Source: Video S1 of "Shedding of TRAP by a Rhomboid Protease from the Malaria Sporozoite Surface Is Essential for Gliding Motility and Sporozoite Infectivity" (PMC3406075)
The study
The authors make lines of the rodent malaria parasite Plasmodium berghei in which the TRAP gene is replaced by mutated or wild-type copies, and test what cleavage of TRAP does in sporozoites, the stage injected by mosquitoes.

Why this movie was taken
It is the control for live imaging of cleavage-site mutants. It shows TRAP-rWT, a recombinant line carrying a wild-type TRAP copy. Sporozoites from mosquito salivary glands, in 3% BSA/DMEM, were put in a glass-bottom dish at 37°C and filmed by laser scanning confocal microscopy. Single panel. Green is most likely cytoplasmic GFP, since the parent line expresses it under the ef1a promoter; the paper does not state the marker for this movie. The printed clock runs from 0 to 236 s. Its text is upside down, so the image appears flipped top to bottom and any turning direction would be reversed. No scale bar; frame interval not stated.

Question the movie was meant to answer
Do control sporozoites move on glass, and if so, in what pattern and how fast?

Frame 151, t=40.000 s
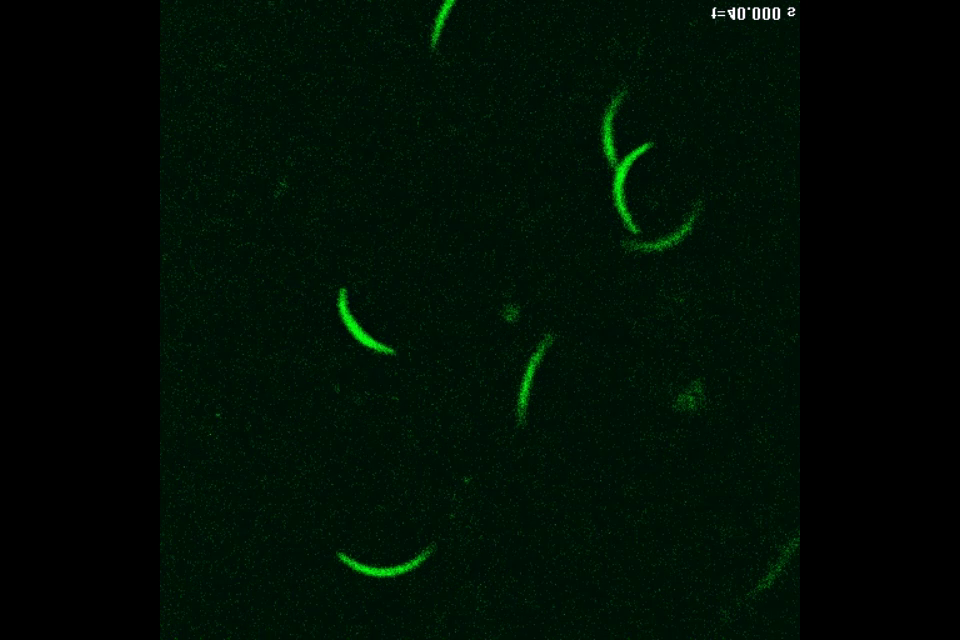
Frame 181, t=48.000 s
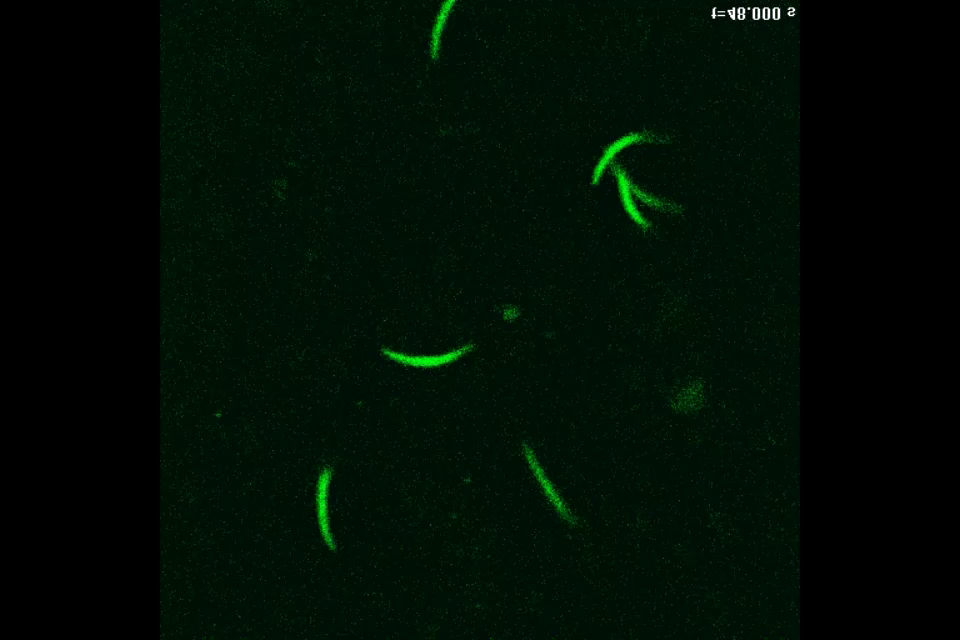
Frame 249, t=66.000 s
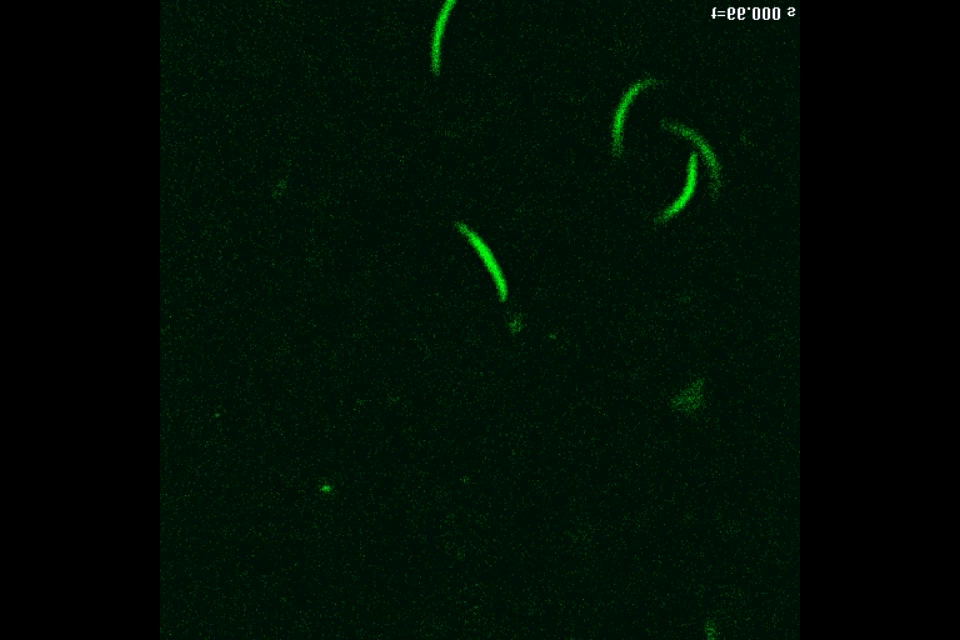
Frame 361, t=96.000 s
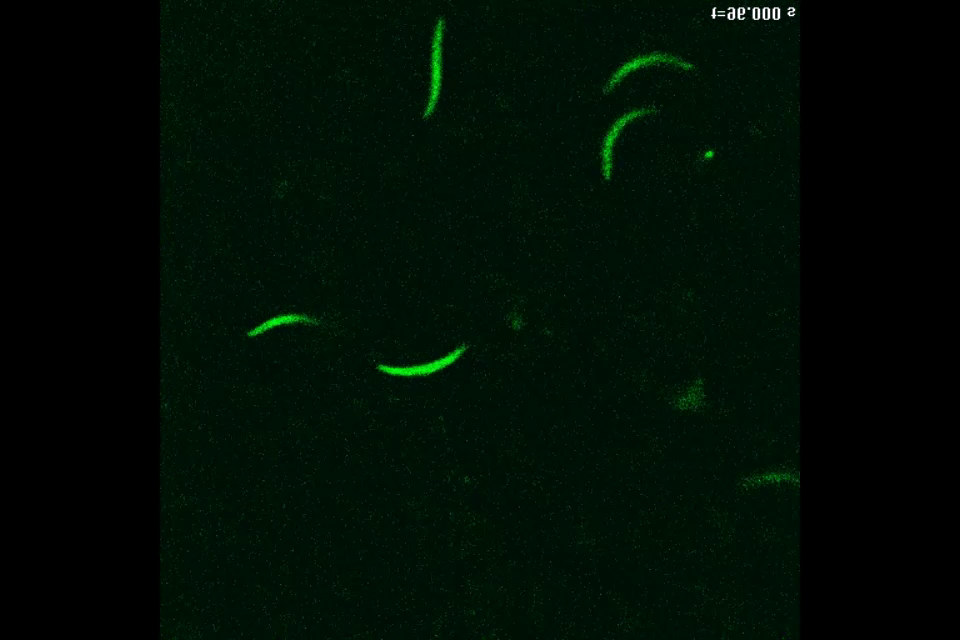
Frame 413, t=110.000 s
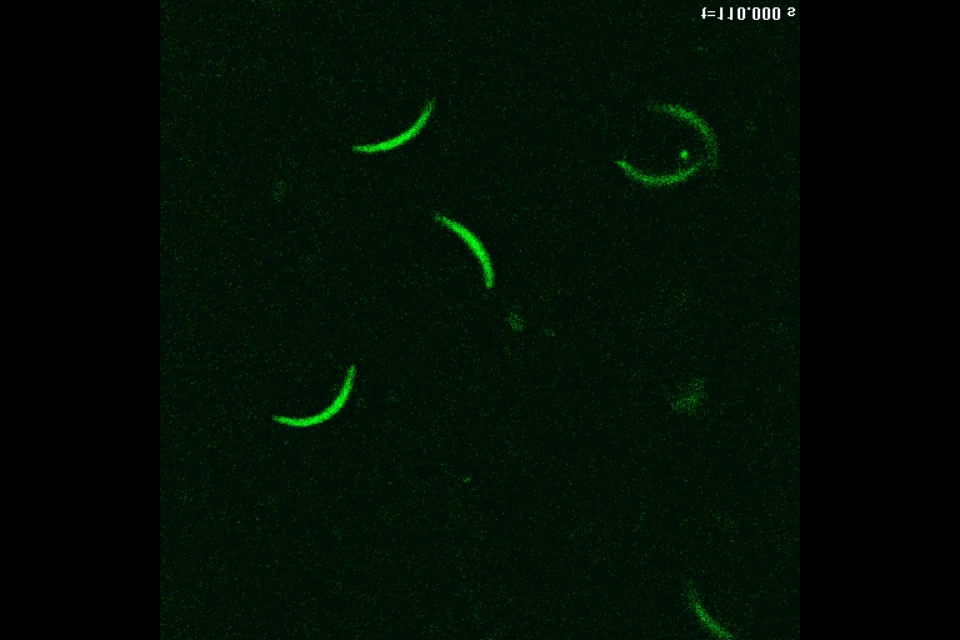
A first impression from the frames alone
A wild-type sporozoite holds a steady, mutant-like slow creep for about a minute, then runs at normal speed. Seen: from about 40 to 100 s the upper-edge cell's front advances by a small, similar amount in each sampled interval. By eye it covers slightly less than one body length in a minute, roughly a tenth of the running pace, and the body stays in focus. After 100-106 s the same cell accelerates several-fold. This looks like a sustained slow state rather than the stop-and-go of its neighbours. The summary says cells in the two cleavage-mutant films advance about a tenth as far per step, so controls may visit the state that mutants occupy. Inference: the mutation may change time spent in a slow state rather than create a new one. Slow release of uncleaved TRAP is one possible cause; a tilted posture with few productive grips is another.

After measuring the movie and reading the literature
Control parasites sometimes creep before gliding fast
In a film of normal malaria sporozoites, one crept at about an eighth of running speed for about 50 seconds and sped up as its bend reversed, but other normal cells crept without reversing, so neither a special posture nor a mutant-like state is proven.

The limits come first. No contact or TRAP imaging exists, only one control movie is available, and my own test showed that the posture I first thought important does not explain slow gliding in general.

Sporozoites glide by gripping the surface with TRAP and pulling it backwards. The paper shows that mutants unable to shed TRAP at the usual site move slowly and in jerks. The first reader saw a control cell creep for a minute and proposed that normal cells visit the mutants' slow state.

The creep is real. With one image every 2 s, the edge cell's front advances about 0.86 body length from 40 to 100 s. Between 46 and 92 s it moves at about 0.0125 body lengths per second, some 12% of a runner in the same film, with 2 of 23 steps near zero. Speed still wanders about fourfold. Two further control episodes could be measured, both at about 0.019.

The stills hid how the creep ends. Once wholly visible, the cell is S-shaped: the front takes the new bend while the rear keeps the old one. The front is at first dimmer. As the rear follows, at 98-104 s, the cell accelerates, runs with reversed handedness, leaves focus and comes down turning the usual way. Opposed bends occur in 6 of its 18 usable frames and 0 of 23 runner frames.

That pattern holds in only 1 of 3 measured creep episodes. The other two show no opposed bends in 31 slow frames. In the mutant films 1 of 4 cells, a VAL cell, is often S-shaped and slow, but it is slow without the S too, and the other three are slow with none. So bend reversal may have contributed in one cell; it is not required.

The link to the mutants is partly supported. Speeds overlap, but form differs: one FFF cell is almost stopped for over a minute, and both FFF cells burst to full control speed. Those bursts fit the reader's broader thought that mutation changes time spent slow rather than top speed, from two cells.

The paper plots ten-cell averages, and its Figure 3B appears to show this very cell without remark. The nearest paper, PMC12583564, already reports mutants that spend more time slow with maximum speed largely kept, and cycles of slow adhesion then fast movement. PMC12884444 reports varied wild-type speeds. What remains new is one control cell whose creep ended in a bend reversal, and the main chirality paper could not be opened. The deciding test is contact imaging of many control cells as they slow and as their bend reverses.

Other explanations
1. Controls visit the same slow state as the mutants (slow release of uncleaved TRAP), about 20%.
For: speeds overlap (control 0.0125-0.019 BL/s; mutant cell medians 0.006-0.016, n=4).
Against: the form differs. FFF 'top' is at 0-0.003 BL/s in most 10 s windows from 100 to 190 s, and both FFF cells (2 of 2) burst to 0.12-0.16 BL/s, full control speed. No control creep shows such long near-zero stretches, except the parked left cell at 4-22 s and the foreshortened mid-left cell. Untested: TRAP cleavage in any filmed cell.

2. Ordinary slow adhesion turnover unrelated to posture, about 30%.
For: upper-left and cluster episodes slow without opposed bends; slower wild-type cells pull harder (PMC12884444).
Against, for the edge cell: acceleration coincides with bend reversal.

3. Artefact (drift, repeated frames, edge clipping), under 2%. Debris is static, frames are even, and the fully visible cell still creeps at 82-92 s.

4. A distinct slow mode in the speed distribution: cannot tell. Control steps show an excess at 1-3 px/s, from a few episodes and including tracks through overlaps; too few cells to fit.

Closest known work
Nearest: PMC12583564 (opened). Same: compares time in speed bins; circling Rep2 and scrambled CSP mutants spend more time at 0.5 µm/s or less without severely reduced maximum speed; describes slow adhesion formation then fast movement; says switches of modality are rare. Differs: CSP mutants, pooled data, no bend reversal in passages read.
PMC12884444 (opened): wild-type speeds vary and slow cells pull harder; circling mainly counterclockwise. Differs: between cells, not within one.
PMC5438254 (opened): LIMP-GFP 'limp', reduced speed with transient curvature changes. Differs: mutant; wild type described as continuous.
PMC5464670 (opened): profilin AAA mutants have many very slow and some high speeds. Differs: mutant.
PMC8557484 (opened): gliding, patch gliding, waving. PMC4943629 (opened): wild-type 2.0 µm/s. PMC7351488 (opened): no matching passage.
PMC4116596 on sporozoite chirality could not be opened and is the likeliest place for flipped or clockwise sporozoites.
Left as new: one control cell in which front-to-rear bend reversal accompanies the end of a creep.

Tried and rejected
- Opposed bends or straight posture as the general cause of slow gliding: rejected by the half-body curvature test.
- My earlier statement that mutant films show no equivalent: withdrawn for the S-shape, which one VAL cell shows often; kept only for creep followed by reversal and a long run.
- 'VAL cells slip backwards': not relied on. The axial speed changes sign, but the body axis is ambiguous in strongly bent or foreshortened cells.
- Automatic linking of all components: background only, since overlaps create false steps.
- Edge-cell track after 158 s and cluster track at 204-210 s mix with neighbours; not used.
- Finding distinct FFF frames by image difference missed some; even sampling used instead, so the shortest pauses are approximate.
- Absolute µm/s: not used; no scale bar.

